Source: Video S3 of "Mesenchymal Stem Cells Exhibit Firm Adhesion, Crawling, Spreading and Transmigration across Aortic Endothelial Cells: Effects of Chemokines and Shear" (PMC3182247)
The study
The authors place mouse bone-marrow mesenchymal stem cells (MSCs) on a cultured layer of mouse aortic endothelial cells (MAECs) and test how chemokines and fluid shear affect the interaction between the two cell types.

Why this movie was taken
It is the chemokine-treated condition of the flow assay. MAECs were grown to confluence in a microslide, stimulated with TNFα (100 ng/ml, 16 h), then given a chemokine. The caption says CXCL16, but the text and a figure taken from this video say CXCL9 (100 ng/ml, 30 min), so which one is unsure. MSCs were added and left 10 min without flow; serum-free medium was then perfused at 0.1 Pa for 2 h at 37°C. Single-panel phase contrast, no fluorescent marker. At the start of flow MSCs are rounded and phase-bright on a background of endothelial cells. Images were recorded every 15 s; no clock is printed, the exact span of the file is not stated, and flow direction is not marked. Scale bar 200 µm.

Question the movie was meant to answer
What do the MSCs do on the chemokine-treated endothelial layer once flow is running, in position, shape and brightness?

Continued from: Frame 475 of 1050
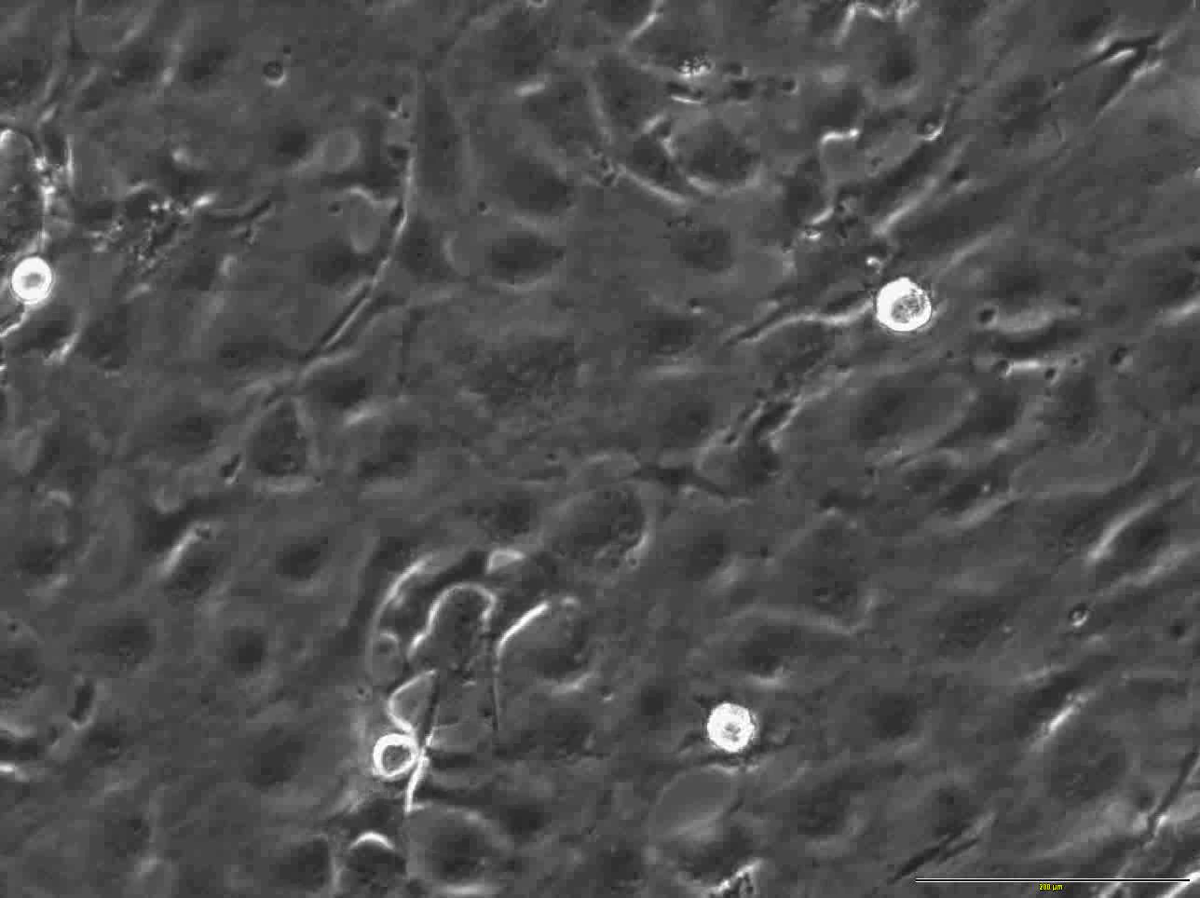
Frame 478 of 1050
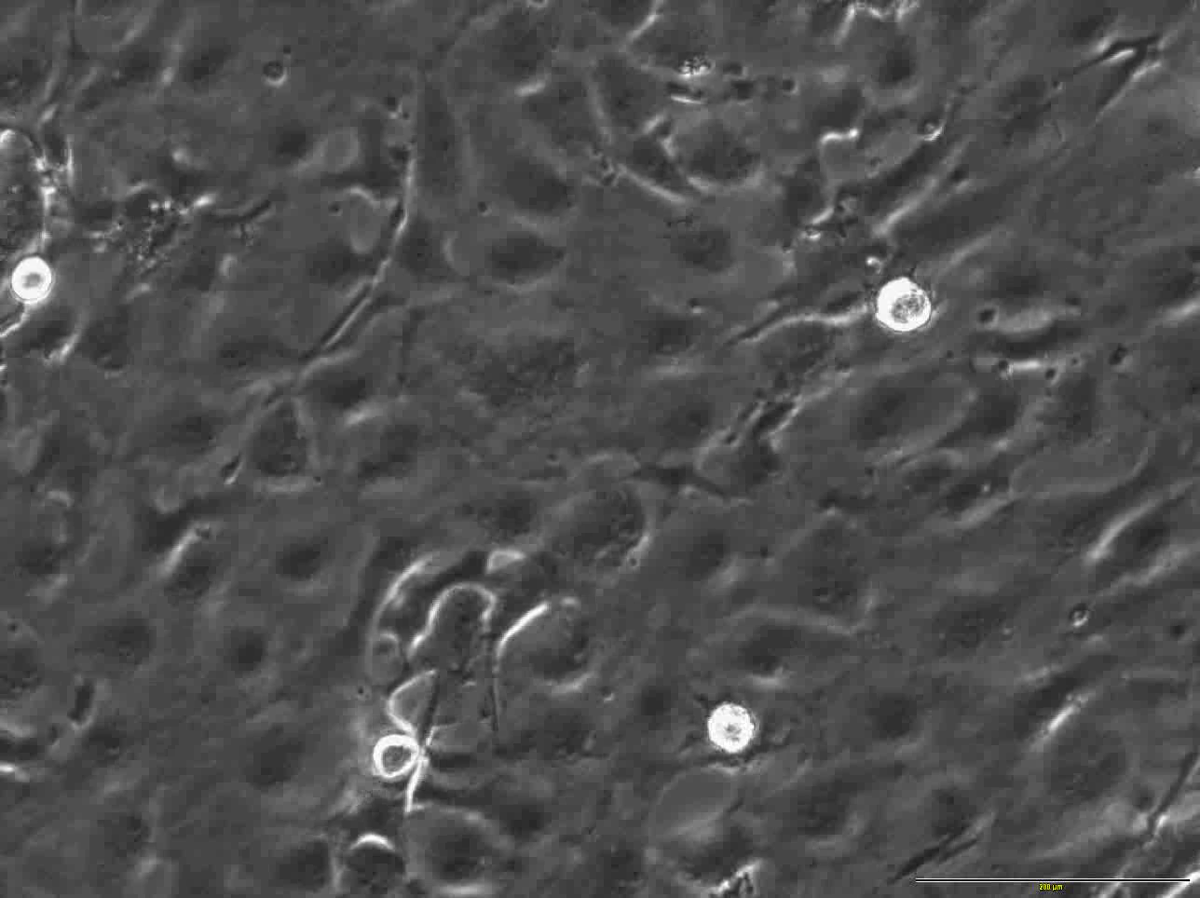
The MSCs do not visibly change state over these three frames, which span one or two images (about 20 s). The doublet's neighbour keeps its narrow bright rim and grey interior where it meets the ridge, so it is still partly thick and has neither finished flattening nor let go. The lone lower MSC stays bright and in place with its short dark processes still out, and any differences in its mottled surface are too small to count as spreading or retraction.

This pause is expected if flattening depends on gradual adhesion growth and cytoskeletal remodelling, since earlier losses of height took minutes. The doublet's ridges also hold their shape, as do the round edge cell and the MSC by the debris. Their stability fits firm attachment, but says nothing new about whether the flattened cells lie above, between or below the endothelial cells.

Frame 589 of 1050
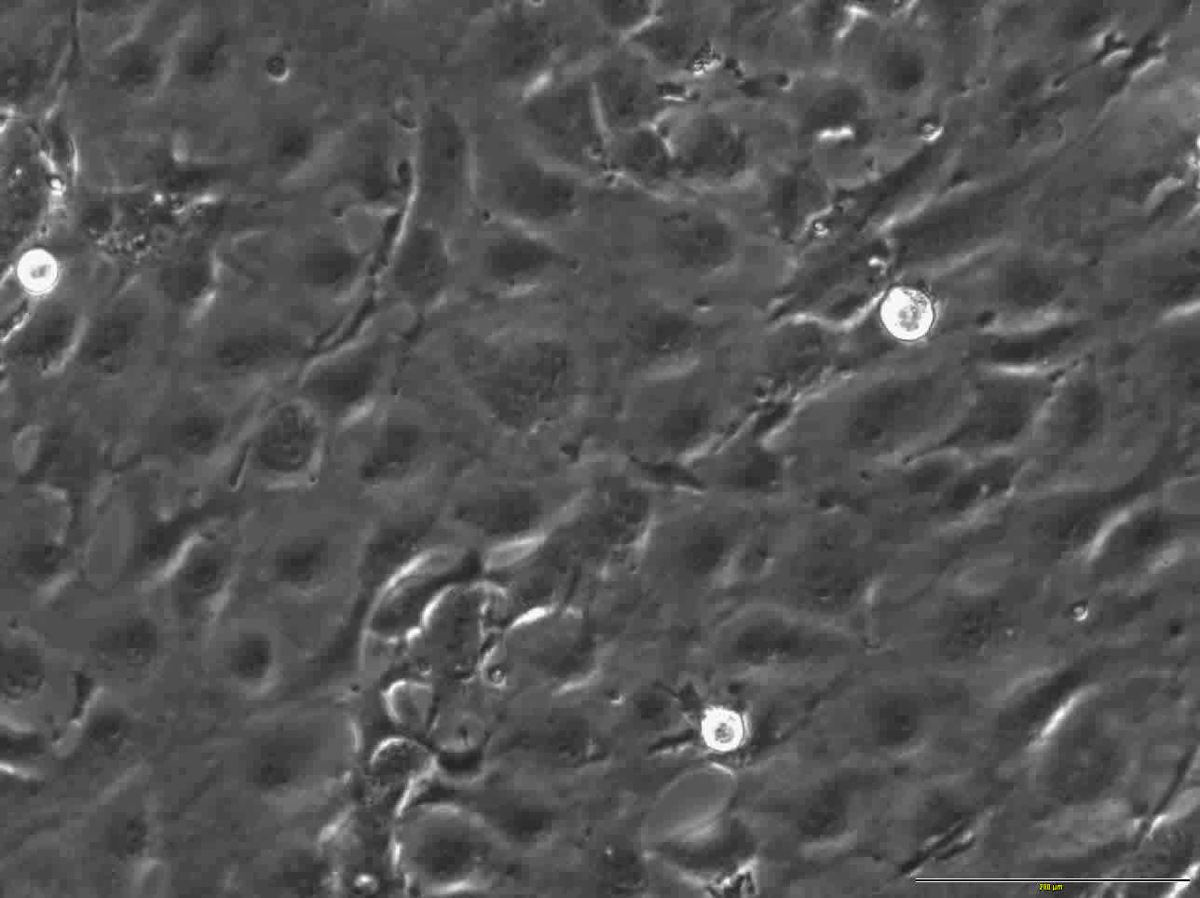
The doublet's neighbour completes the transition I expected. After the slow greying, its ring-like rim collapses within about 18 frames (2 min), leaving a granular, dark body under a curved ridge. Because the body stays in place, this is flattening or insertion rather than detachment. The new ridge again resembles a lifted endothelial edge, though depth remains unproven.

The lone lower MSC now commits further. One dark process lengthens to about 35 µm toward the doublet, then shortens and broadens, while a second grows from the lower side and small dark patches appear around the body. The still-bright body narrows slightly and shifts only 5-10 µm. Because one process replaces another, the cell is probably still testing several footholds with actin-driven, integrin-anchored protrusions, but it now holds longer ones than before.

Between the doublet's ridges, a long thin dark strand shortens late into a knobbly end and then a small round remnant, probably a tensed process or cell edge that released. The edge cell and the MSC by the debris stay round and attached.

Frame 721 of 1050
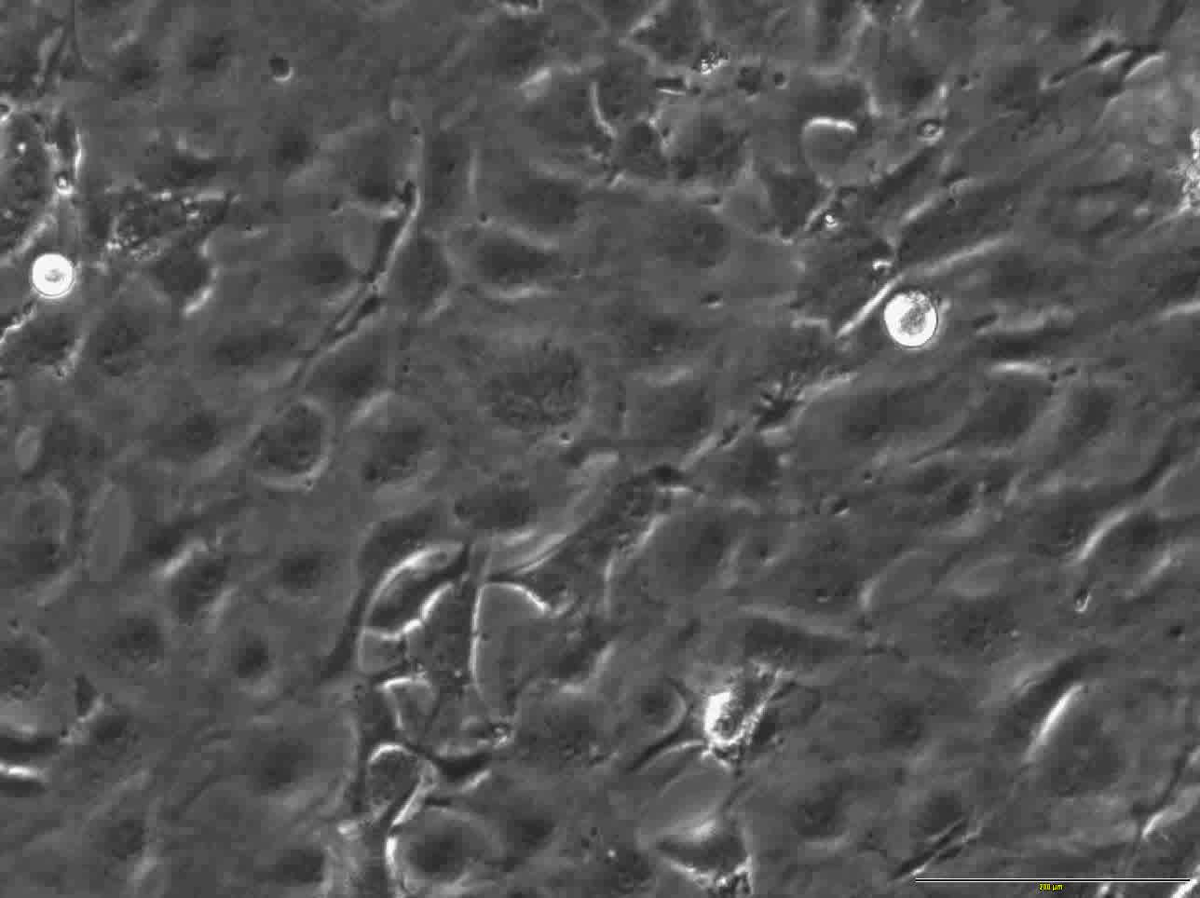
The lone lower MSC passes from probing to flattening, though it is not finished. Its dark processes stay out while the body remains a bright ring. The body then becomes lopsided, and over about 70 frames (7 min) the ring opens into a crescent beside a granular, ruffled sheet. That sheet spreads away from the doublet, on a side that carried none of the earlier long processes, so the first footholds did not set the route of the body. The process on the lower side becomes long and thin. Actin-driven protrusion probably now spreads the cell body itself while integrin contacts hold it, since it barely moves.

Around the doublet and its flattened neighbour, the beaded boundary straightens and joins the ridge as one smooth, thin arc, and the granular body fades into the layer. This suggests an edge drawn taut around settled cells, which fits insertion into the endothelium but does not prove it.

The MSC by the debris and the edge cell stay round, shifting only about 10 µm, so firm holding still does not guarantee spreading.

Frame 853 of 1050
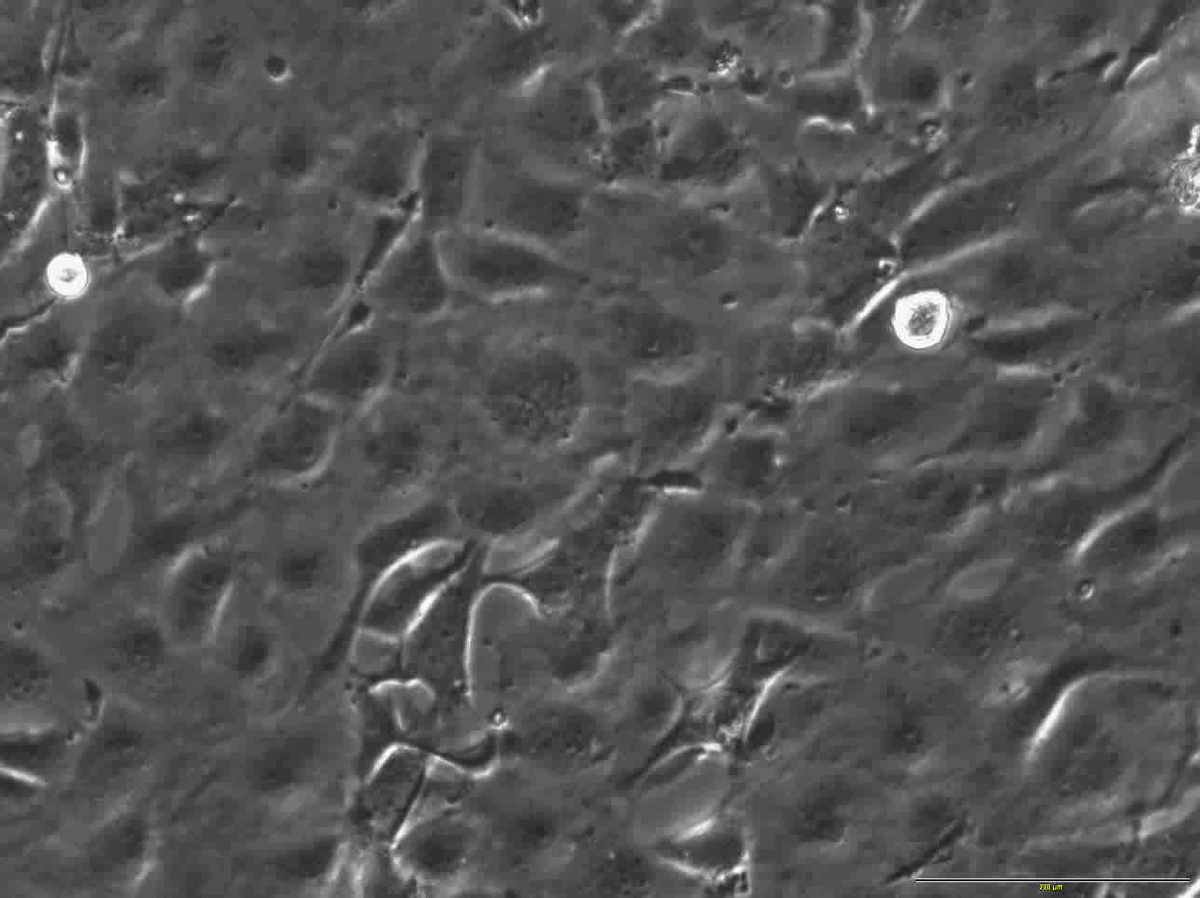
The lone lower MSC completes its flattening, leaving the one by the debris as the only clearly rounded MSC in view, besides the round edge cell. Its bright crescent fades first, over about 40 frames (4 min), leaving a granular body that darkens more slowly and stays in place between thin bright edges. Loss of height without departure rules out detachment. Probably actin-driven spreading and integrin anchorage have overcome cortical tension, after long probing.

The doublet's ridges persist, and the scalloped inner one pulls into a straighter streak, suggesting a taut cell edge. However, a similar ridge lengthens into a broad arc around a flat cell near the scale bar, where no rounded MSC is seen entering. Such ridges therefore cannot by themselves identify insertion, which weakens my earlier use of them.

The edge cell creeps steadily about 10 µm and the MSC by the debris about 7 µm the same way, perhaps with weak flow bias. The latter becomes slightly angular but keeps its thick halo, so it has not spread.

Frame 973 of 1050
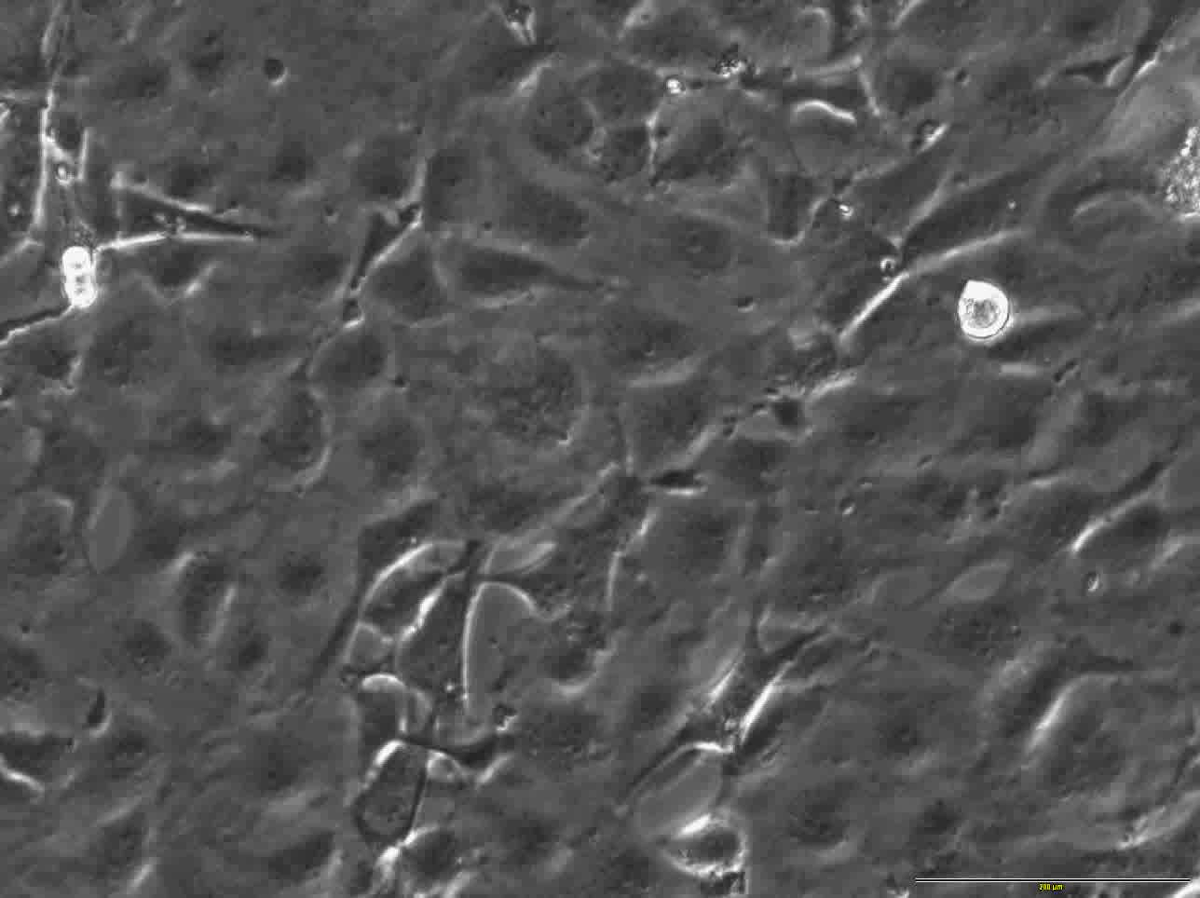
The last rounded MSC loosens without flattening, so its long hold was not fixed anchorage. The one by the debris creeps away for about 80 frames, then moves roughly 25 µm within 20 frames (2 min) and stops again, ending about 45 µm from its start. It keeps its thick halo and gains one angular corner, as if it probably lost a few bonds and caught on new ones. Flow drag or crawling could both supply the force.

The round edge cell elongates to an oval, then late becomes a narrow body with a waist and two lobes, about twice as long as wide, shifting only about 10 µm. It stays bright, so this is not insertion. After its long rounding, early division is the likeliest reading; blebbing is also possible. Beside it, where an MSC flattened earlier, a dark cell carrying bright granules narrows to a taper with straight bright edges. It is probably that MSC, now stretched taut within the layer.

The lone lower MSC loses its granularity and blends into a thin, tapered profile, which supports stable flattening. The doublet's main ridges persist.

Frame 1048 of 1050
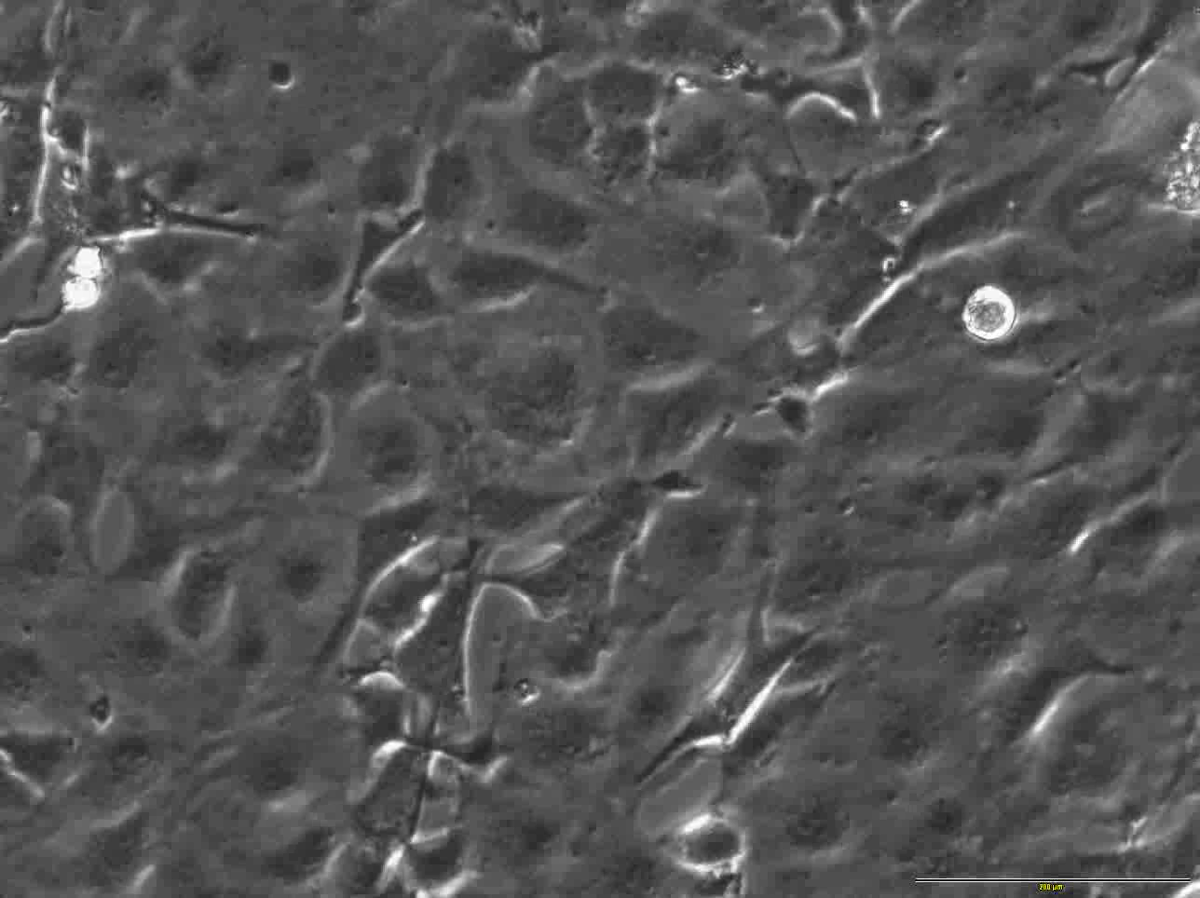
The edge cell now probably divides. Its narrow, lobed body pinches into two compact, phase-bright bodies of similar size, roughly 20-25 µm each, with the cleft clear within about 25 frames (2-3 min). They then stay side by side and bright, which fits an actomyosin ring completing cytokinesis. Its earlier slow rounding, with strands left tied to the layer, fits mitotic rounding too, although interphase cells losing adhesion also round and leave retraction fibres [PMC10165398]. No chromosomes are resolved, so large blebs or fragmentation remain possible, and whether it is an endothelial cell or an MSC is not shown. The dark, tapered cell beside it narrows and loses one of its straight bright edges, probably as tension there eases.

The MSC by the debris loses its angular corner, becomes round and shifts only about 5 µm, so it stays attached. Its grey interior widens slightly and its rim evens out, but it is still thick, too little to call spreading.

The flattened MSCs and the doublet's main ridges persist to the end. All but one of the MSCs that stayed in view have therefore flattened stably under flow, though phase contrast leaves their depth unproven.

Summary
In this model vessel wall, MSCs hold to TNFα- and chemokine-treated endothelium and then lose height one by one. The probable mechanism is integrin anchorage with actin-driven spreading, which gradually overcomes cortical tension; none of these molecules is visible here. Early on (frames 1-97), rounded MSCs hold, shift and reshape reversibly, and one reels itself along a strand apparently anchored to the endothelium. The doublet flattens first (frames 97-229). One neighbour follows by frame 313, the MSC near the edge cell by 430, the second neighbour by 589, and the lone lower MSC by 853. Once under way, rim loss takes about 18-70 frames (2-7 min), but onset varies by more than an hour. Two cells extend dark processes before the body sinks. Of ten rounded MSCs, six flatten in view, one at the field edge probably flattens partly out of view (frames 169-229), two leave view and one stays round. A separate cell at that edge rounds up (frames 169-430) and probably divides by 1048. Each image is held for two or three frames, so at 15 s per image a frame is about 6 s and the file about 105 min, in line with the stated 2 h.

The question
Partly answered. Most MSCs stay attached under flow and change from compact and phase-bright to thin, dark and irregular, with little displacement (doublet, frames 97-229; neighbours, 313 and 475-589; MSC near the edge cell, 430; lone lower MSC, 721-853). They remain flat to the end. The rounded debris MSC instead moves about 75 µm overall without flattening. Loss of height in place rules out simple detachment, but phase contrast cannot separate crossing beneath the endothelium, spreading on top, or wedging between endothelial cells, as tumour cells do [PMC4183660]. Unmarked flow leaves drag versus crawling open. The change does not require added chemokine: in Video S2 (TNFα without it) MSCs also flatten in place beside similar bright ridges. There, half the phase-bright area is gone at about 70 min against about 35 min here, but cells leaving the field speed the loss here, S2 starts with more clumps, and each is one field, so a chemokine effect on timing is only suggested.

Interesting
1. Flattening clusters: the doublet and both neighbours enter one small region. An early cell may loosen junctions or signal to others, or the site may be permissive. A single MSC beside a flattening cluster in Video S2 flattens late in the same way. Low confidence, since there are few cells and the lone lower MSC flattened apart. Test: compare entry positions with random simulations while imaging VE-cadherin-GFP.

2. Smooth, pale patches with sharp bright edges appear in the endothelial layer, including places where no MSC was seen entering (frames 475-1048). They could be gaps or taut, lifted margins, so some MSCs might use openings rather than cross intact junctions. Moderate confidence that the layer remodels, low that these are gaps. Test: confocal imaging of labelled MSCs and junctions, with endothelium-only flow controls.

3. The edge cell emerges beside a flattening MSC, rounds up between strands, stays round for about an hour and then splits into two similar bodies. It may be an endothelial cell displaced by the MSC, as tumour-cell insertion makes some endothelial cells round up [PMC4183660], or simply one entering mitosis. A bright round cell late in such an assay is therefore not always a non-spreading MSC. Division is probable; the cell's identity is a guess. Test: label MSCs and endothelium differently, with H2B-GFP in both.

